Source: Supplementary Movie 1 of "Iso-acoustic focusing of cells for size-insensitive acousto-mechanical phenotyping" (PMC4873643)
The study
The authors develop a microfluidic method to measure the effective acoustic impedance of single suspended cells. A piezo actuator on a silicon-glass chip sets up a half-wavelength resonant sound field (about 2 MHz) across the width of a channel 375 µm wide and 150 µm deep. The force of the sound on a cell depends on how the cell's density and compressibility differ from those of the surrounding liquid.

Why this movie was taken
It belongs to a stop-flow series in which cells are suspended in uniform media with different amounts of iodixanol, which raises the medium's acoustic impedance. Here, murine BA-F3 pro B cells (bright spots on black) are in 10% iodixanol, with no flow along the channel. Actuator voltage 1.4 V peak-to-peak. Single top-view panel; the channel appears to run vertically in the frame. 30 frames at 3 per second (about 10 s), starting immediately after sound onset. The dye is not stated for this movie; no scale bar or clock.

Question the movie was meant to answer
How, if at all, do the cells move in the sound field in this medium?

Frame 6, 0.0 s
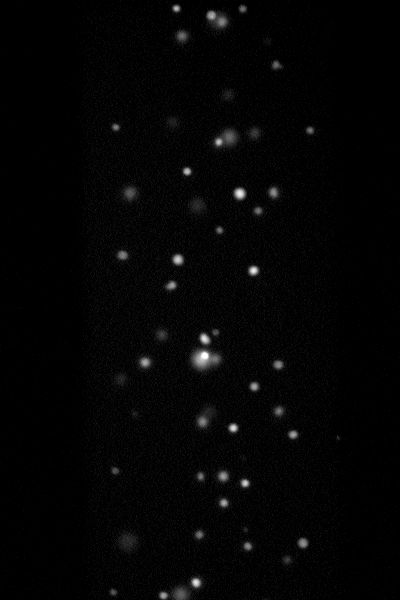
The system is a suspension of murine BA-F3 pro B cells, round lymphoid precursors that grow without attachment and so respond to sound as free, nearly spherical bodies. A cell's acoustic impedance, its density times its speed of sound, sums up its water, protein, nucleic acid and lipid content. Iodixanol raises the impedance of the medium outside. In a half-wavelength resonance the pressure node lies along the channel's midline and the antinodes lie at the side walls. Cells of higher effective impedance than the medium are pushed to the midline, those of lower impedance toward the walls, and matched cells feel almost no force. The experiment asks which applies in 10% iodixanol, and how much individual cells differ.

The sound has already been on for about two frame intervals. In the first frames of the recording the cells rest across the whole width and share only a slight drift along the channel, so the liquid was not quite still. By now the typical cell has moved about 6% of the channel width toward the midline, and the share of cells in the middle third has risen from about 40% to 60%. That crowding is early focusing, not chance. Sharp and blurred cells together show that they occupy different depths, so brightness reflects focus as well as dye uptake. Some cells overlap or sit as close pairs, and a few of these may be adhering or dividing.

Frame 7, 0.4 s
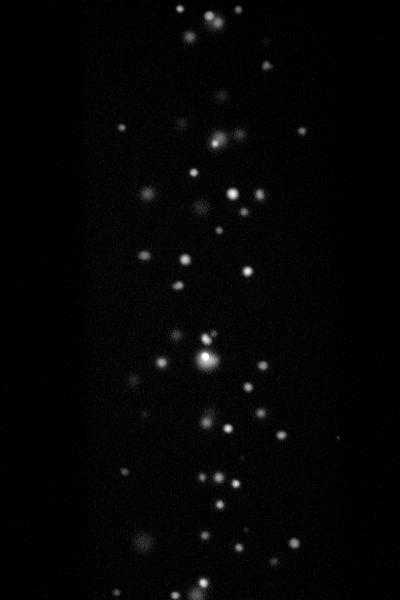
The BA-F3 cells are being pushed to the midline from both sides, so at this iodixanol level most still have a higher effective impedance than the medium. Cells on opposite sides travel in opposite directions, which bulk flow cannot produce; the drift along the channel is real but small, typically 0.3% of the width in this interval and more in many blurred cells. Sharp and blurred cells alike move inward, favouring acoustic radiation force over streaming, which should circulate in opposite directions at different depths.

Cells already near the midline barely move, those farthest out often move modestly, and many between move faster, as expected if the force vanishes at the node and the antinodes. However, cells at similar distances from the wall differ several-fold in displacement. Size probably contributes, because force scales with volume and drag with radius, and so may impedance. Depth probably matters too: allowing for position, blurred cells approach about 1.4 times as fast as sharp ones. A few tiny, faint specks stay nearly still, and are probably debris or cell fragments. The stretched look of one fast cell is probably motion blur rather than deformation.

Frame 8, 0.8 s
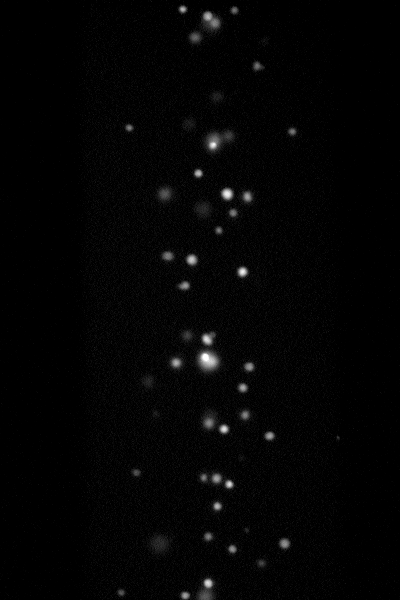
The BA-F3 cells keep converging on the pressure node from both sides. None visibly heads for a wall, so there is no sign here of cells less acoustically dense than 10% iodixanol. The suspension is contracting into a loose central column, while cells already at the midline hold their place, as expected at a stable force minimum.

The spread in response is now clearer. One cell midway to the side wall covers almost a tenth of the imaged width and closes quickly on a slower, more central cell. Nearer the node, a small, dim cell advances about twice as far as brighter, larger-looking cells at similar distances. Apparent size therefore does not predict speed, although brightness and focus distort it. Impedance probably contributes, as may drag near the channel floor or roof; a difference in local sound strength is less likely between such close neighbours.

One faint speck also moves inward, so it may be a dim cell rather than debris; others remain still.

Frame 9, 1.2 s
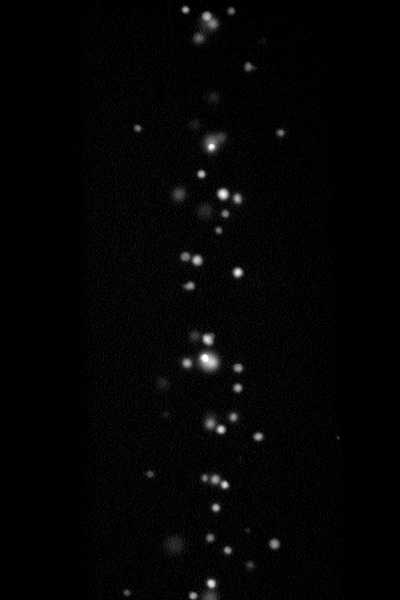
The BA-F3 cells continue to focus on the pressure node and the column narrows, with still no cell clearly heading for a wall. Central cells have almost stopped, while cells midway out still cover roughly 4–7% of the imaged width.

Individual differences now change the order of the cells. Of two neighbours on the same side, the outer moves about twice as far and draws level with the inner, so position alone cannot explain its lead. The outer also drifts several times faster along the channel, so it probably lies farther from the floor or roof. The fast cell noted earlier has nearly reached its slower neighbour, but has itself slowed and looks rounder. Weakening force toward the node explains the slowing, and the rounding supports motion blur over deformation. Contact forces between the two are not needed to explain their approach.

Defocused cells move not only as fast as sharp ones but, allowing for position, about 1.5 times faster. Depth is therefore a likely contributor: drag rises near the floor and roof, and in this type of channel streaming there runs toward the side walls with a return flow in the bulk (PMC7048738). Size and impedance may add to the spread but are still inseparable here. Some tiny specks barely move, consistent with force falling steeply with size.

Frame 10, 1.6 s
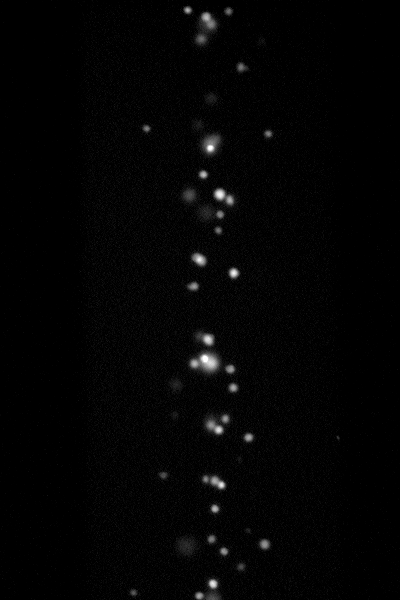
The field keeps driving the BA-F3 cells toward the node, and the column tightens to mostly closely spaced cells near the midline. No cell reverses or heads for a wall, so those that respond visibly remain acoustically denser than 10% iodixanol.

The two neighbours that had drawn level now separate: from almost the same distance, one again moves about twice as far and overtakes the other. Starting position cannot explain this, so the difference persists as a property of the cells (size, impedance) or of their depth. The largest steps, about 5% of the imaged width, belong to cells roughly midway to the wall, including strongly defocused ones, while a cell farther out moves about half as far. That fits force peaking between node and antinode.

The fast cell has now merged in projection with its slower neighbour. They may only overlap at different depths; adhesion, or sound-scattering attraction at short range, cannot be judged yet. Several tiny specks still barely move.

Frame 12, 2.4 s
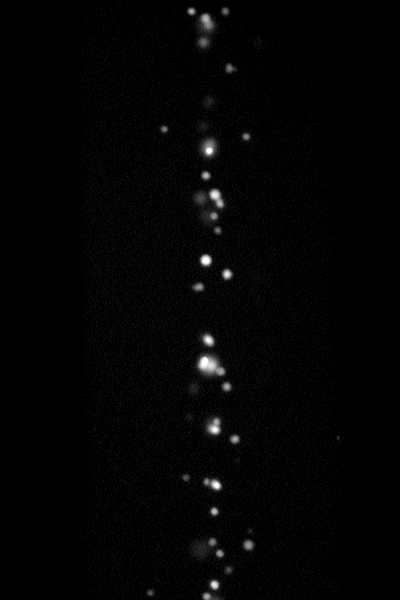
The BA-F3 cells keep settling on the pressure node, and many slow as they near it, the damped approach expected when a weakening radiation force balances drag. One strongly defocused cell takes its second step only half as long as its first. By contrast, one of the outermost responding cells keeps a steady pace, consistent with it moving into stronger force. No whole cell heads for a wall.

Of two neighbours on the same side, the one nearer the node advances farther and their separation widens, although position alone should favour the outer. Size, impedance or depth must differ.

The merged pair is now one round, brighter spot, so the two cells probably lie at different depths rather than adhering side by side.

Many cells also share a slight drift along the channel, larger in some defocused ones, probably residual flow. A tiny speck shifts about 1% of the imaged width outward, possibly carried by streaming; others barely move.

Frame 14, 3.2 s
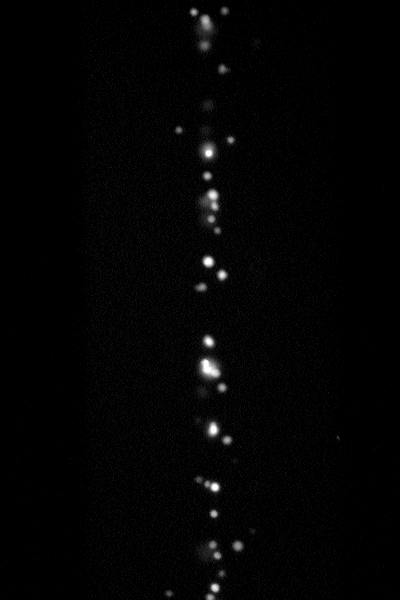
The remaining off-node BA-F3 cells keep closing on the midline, and most move more slowly. Cells partway in shorten their second step, while the outermost keeps a steady pace of about 3.6% of the imaged width per 0.4 s. No whole cell moves toward a wall.

Two cells on opposite sides of the imaged length but on the same side of the node, at nearly equal distance from it, differ again: the smaller-looking one covers about 6% of the width, the larger-looking about 4%. Volume alone would predict the reverse. The faster one also drifts about four times as far along the channel, so it probably lies farther from floor and roof, where drag is lower; impedance may add to this. Two other cells hardly move. One, about 3% of the width off the midline, has neither focused nor drifted since before the sound acted, so it probably touches the floor or roof. Another, about 7% off, came in slowly until now and has stalled; a near match to the medium would slow it throughout rather than stop it there.

In the column, one small cell slides past a brighter neighbour along the channel while their spacing grows slightly, so firm contact is unlikely. Other mergers may be overlap in depth. One tiny speck creeps outward by another 1%, supporting weak streaming that whole cells override.

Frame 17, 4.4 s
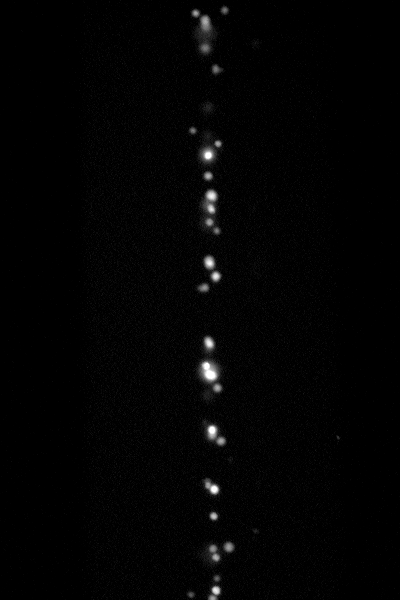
The BA-F3 cells are in the last phase of focusing: the stragglers reach the column while the radiation force on each fades toward the node. The outermost cell, steady until now, covers about 3.5, 2.7 and then 2.4% of the imaged width per 0.4 s, the expected slowing. No whole cell turns back.

The individual differences persist this close to the node. At similar offsets, a small-looking cell advances about 5% of the width and a larger one about 3.5%, again the reverse of what volume alone predicts; the faster also drifts three times as far along the channel, in keeping with a depth less slowed by floor or roof. The non-focusing cell and the stalled cell stay within about 0.3% of the width sideways while blurred cells nearby drift along the channel, which favours contact with a surface over an impedance match.

Two bright spots in the column lengthen along the channel, as if overlapping cells were being parted by unequal drift; these are probably stacked at different depths, not adhering. One speck creeps outward and another inward, perhaps because they differ in size or sit in different streaming layers.

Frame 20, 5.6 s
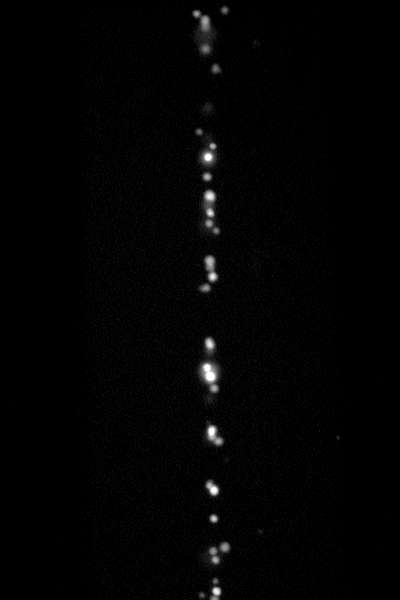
The field is now pulling the last off-node BA-F3 cells in by ever smaller steps. The outermost straggler advances about 1.9, 1.3 and then 1.1% of the imaged width per 0.4 s, losing nearly half its remaining offset. Near the node the force falls almost linearly with distance, so an approach close to exponential is expected, its rate set by size, impedance and drag.

Those rates still differ: two cells start about equally far from the node on opposite sides, yet the small-looking one covers about 2.4% of the width and the larger-looking one 1.5%. A slow cell near the column creeps in by only about 0.4% while the stalled cell across from it stays fixed, and the non-focusing cell moves by 0.2%; contact with a surface still explains the last two.

One lengthened column spot resolves into two lobes as its cells drift unequally along the channel, supporting overlap without firm adhesion; different depths in residual flow would explain this. One speck moves outward and another inward, each by over 1%, again consistent with weak streaming.

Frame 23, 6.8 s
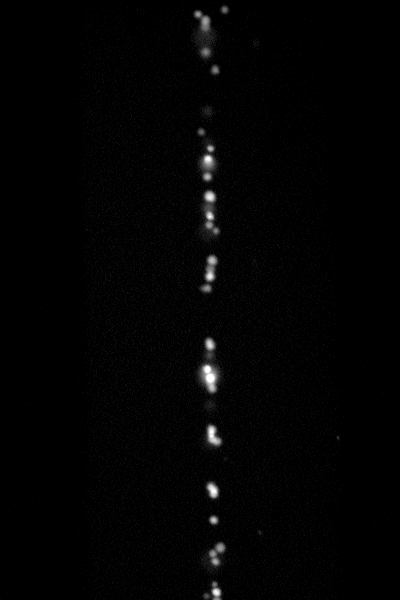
The BA-F3 suspension is now nearly at its mechanical end state: most cells lie at the pressure node, where weak residual force leaves only slow corrections. The former outermost straggler covers about 1.7% of the imaged width over the whole interval, and a dim cell on the opposite side about 1.9%; no whole cell returns toward a wall. The non-focusing cell stays fixed, still consistent with attachment.

Neighbours now influence position within the column. Two bright cells, with a dimmer one between them, shift sideways in opposite directions and exchange sides at nearly constant spacing, like a turning short chain. An isolated cell should not pass beyond its node, so contact or short-range, sound-mediated attraction is probable, though this cannot establish adhesion.

Elsewhere, a blurred cell slides along the channel from behind a sharp one that barely moves, supporting overlap at different depths and depth-dependent residual drift. The tiny specks move little, so this interval adds scant evidence for streaming.

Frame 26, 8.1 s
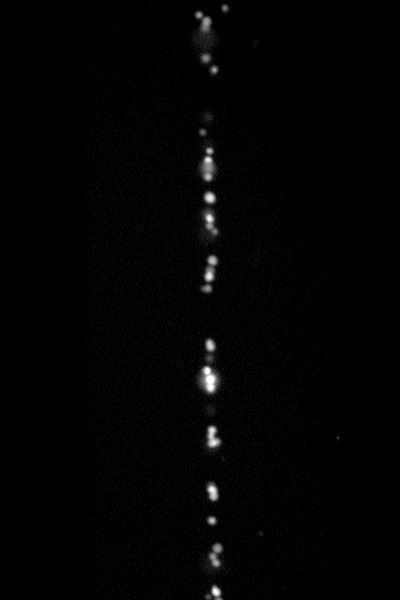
The BA-F3 suspension stays in its focused state. The radiation force now mainly trims the column, and no whole cell heads for a wall, so the outcome in 10% iodixanol still points to cells of higher effective impedance than the medium. One of the last stragglers moves in by about 1% of the imaged width over the whole interval.

Within the column, neighbours keep rearranging. One cell at the end of a bright cluster swings inward and lines up along the node, as lateral trapping would favour. An L-shaped group keeps its bend, perhaps because contact or sound-mediated attraction balances the very weak force there.

Axial drift now rivals focusing: several blurred cells slide about 2% along the channel past nearly still sharp ones, supporting depth-dependent residual flow. The stalled cell, the most off-node whole cell, keeps its offset but creeps slightly the opposite way along the channel, and the non-focusing cell edges inward by about 0.5%. Neither therefore seems firmly attached; loose contact with the floor or roof would fit better. The tiny specks barely move.

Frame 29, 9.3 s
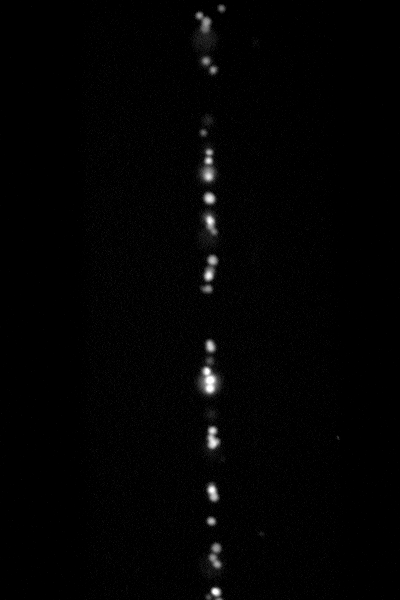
The BA-F3 cells hold their focused state at the pressure node, and the little motion left is mostly along the channel. The whole cell farthest from the node moves in by about 1.3% of the imaged width, so it is neither firmly attached nor impedance-matched. A cell just across the column from it keeps its offset; attachment, slow response or support from its neighbours could explain this.

One strongly blurred cell slides about 2% along the channel, over a sharp cell that stays put, and several other blurred cells drift the same way. This again fits cells stacked at different depths in residual flow. A bright cell closes slightly on its dimmer neighbours; drift or weak attraction could do this. The L-shaped group keeps its shape, and the specks barely move.

The field has thus gathered nearly all visible whole cells at the node, as expected if they are acoustically denser than 10% iodixanol. Differences in speed alone cannot give each cell's impedance, because size and depth also matter.

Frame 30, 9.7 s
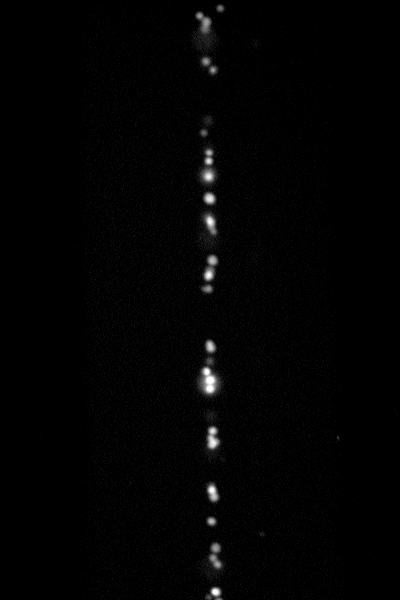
The BA-F3 suspension ends the movie in its focused state, with the radiation force nearly spent. The farthest off-node whole cell creeps inward by only about 0.5% of the imaged width, and the cell across the column from it stays put. The rest of the column keeps its lateral order.

The clearest motion is again along the channel. A blurred cell slides by roughly 1% until it sits almost concentric with a sharp, nearly still cell. Passing into alignment without displacing it supports different depths in residual flow; adhesion would hold their spacing fixed. Neighbouring groups keep their spacing, which fits either contact or equal drift.

The tiny specks remain off the node, consistent with force falling steeply with size. Over the 10 s, whole cells focused inward and none visibly went to a wall, so 10% iodixanol probably lies below the effective impedance of nearly all these cells. That sets a lower bound; finding each cell's match needs denser media or a gradient.

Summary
BA-F3 cells in a half-wavelength sound field act as free bodies. Each feels a force set by its size and its impedance contrast with the medium, opposed by viscous drag. The first frames show cells at rest across the channel but for a slight drift along it; the sound then acts, and by 0.0 s they have already moved in by about 6% of the width. By 0.4 s they are still moving inward from both sides, and by 1.2 s the column is clearly narrower. Cells midway out tend to move fastest and then slow, as expected for a force that peaks between node and antinode and vanishes at both. By 3.2 s only stragglers remain well off the node, and by 6.8 s nearly all whole cells form a narrow line.

From then to 9.7 s the line changes little. Neighbours turn and align, while blurred cells slide along the channel past sharp ones, probably at other depths in slight residual flow. Sharp and blurred cells both focus, so radiation force explains the inward motion better than streaming. Blurred cells focus about 1.4 times faster, however, so depth affects the pace.

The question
The cells move to the pressure node and stay there. Comparing 0.0, 1.2 and 3.2 s shows convergence from both sides; 6.8 and 9.7 s show the stable end state. No whole cell visibly goes to a wall. The movie answers the direction clearly: nearly all visible cells have a higher effective impedance than 10% iodixanol. It answers only partly how much individual cells differ. Their speeds vary, but size, depth and impedance act together, and a slow cell need not be nearly matched. The movie gives a lower bound for impedance, not its value. Companion movies of the series bracket it: in 25% iodixanol nearly all cells go to the walls, and in 20% they split and circulate without one clear direction.

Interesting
1. Two cells starting equally far out on the same side advance about 9% and 13% of the imaged width by 1.2 s, and another starting slightly nearer the node advances 24%. Across 31 cells, allowing for position, those that drifted faster along the channel before the sound acted tend to focus faster (rank correlation 0.6). Depth therefore probably explains part of the spread, through drag and streaming near floor and roof; size, cell-cycle stage or composition may explain the rest (variation: confident; depth: moderate; the rest: unknown). Test: track each cell in depth, measure its diameter and DNA content, then find its matching medium.

2. Two faint specks at similar offsets on the same side creep in opposite directions, one outward by about 6% of the width and one inward by about 8%, between 0.0 and 9.7 s. They could be fragments or vesicles of different impedance, or tracers of streaming at different depths, which runs toward the side walls near floor and roof and returns in the bulk in this type of channel (PMC7048738) (low confidence). Test: viability and membrane dyes, with tracer beads imaged by depth.

3. A two-lobed object travels to the column and remains two-lobed at 9.7 s. It may be a dividing or adhering pair (moderate confidence that it is joined). Test: DNA staining and bright-field imaging with the sound off.

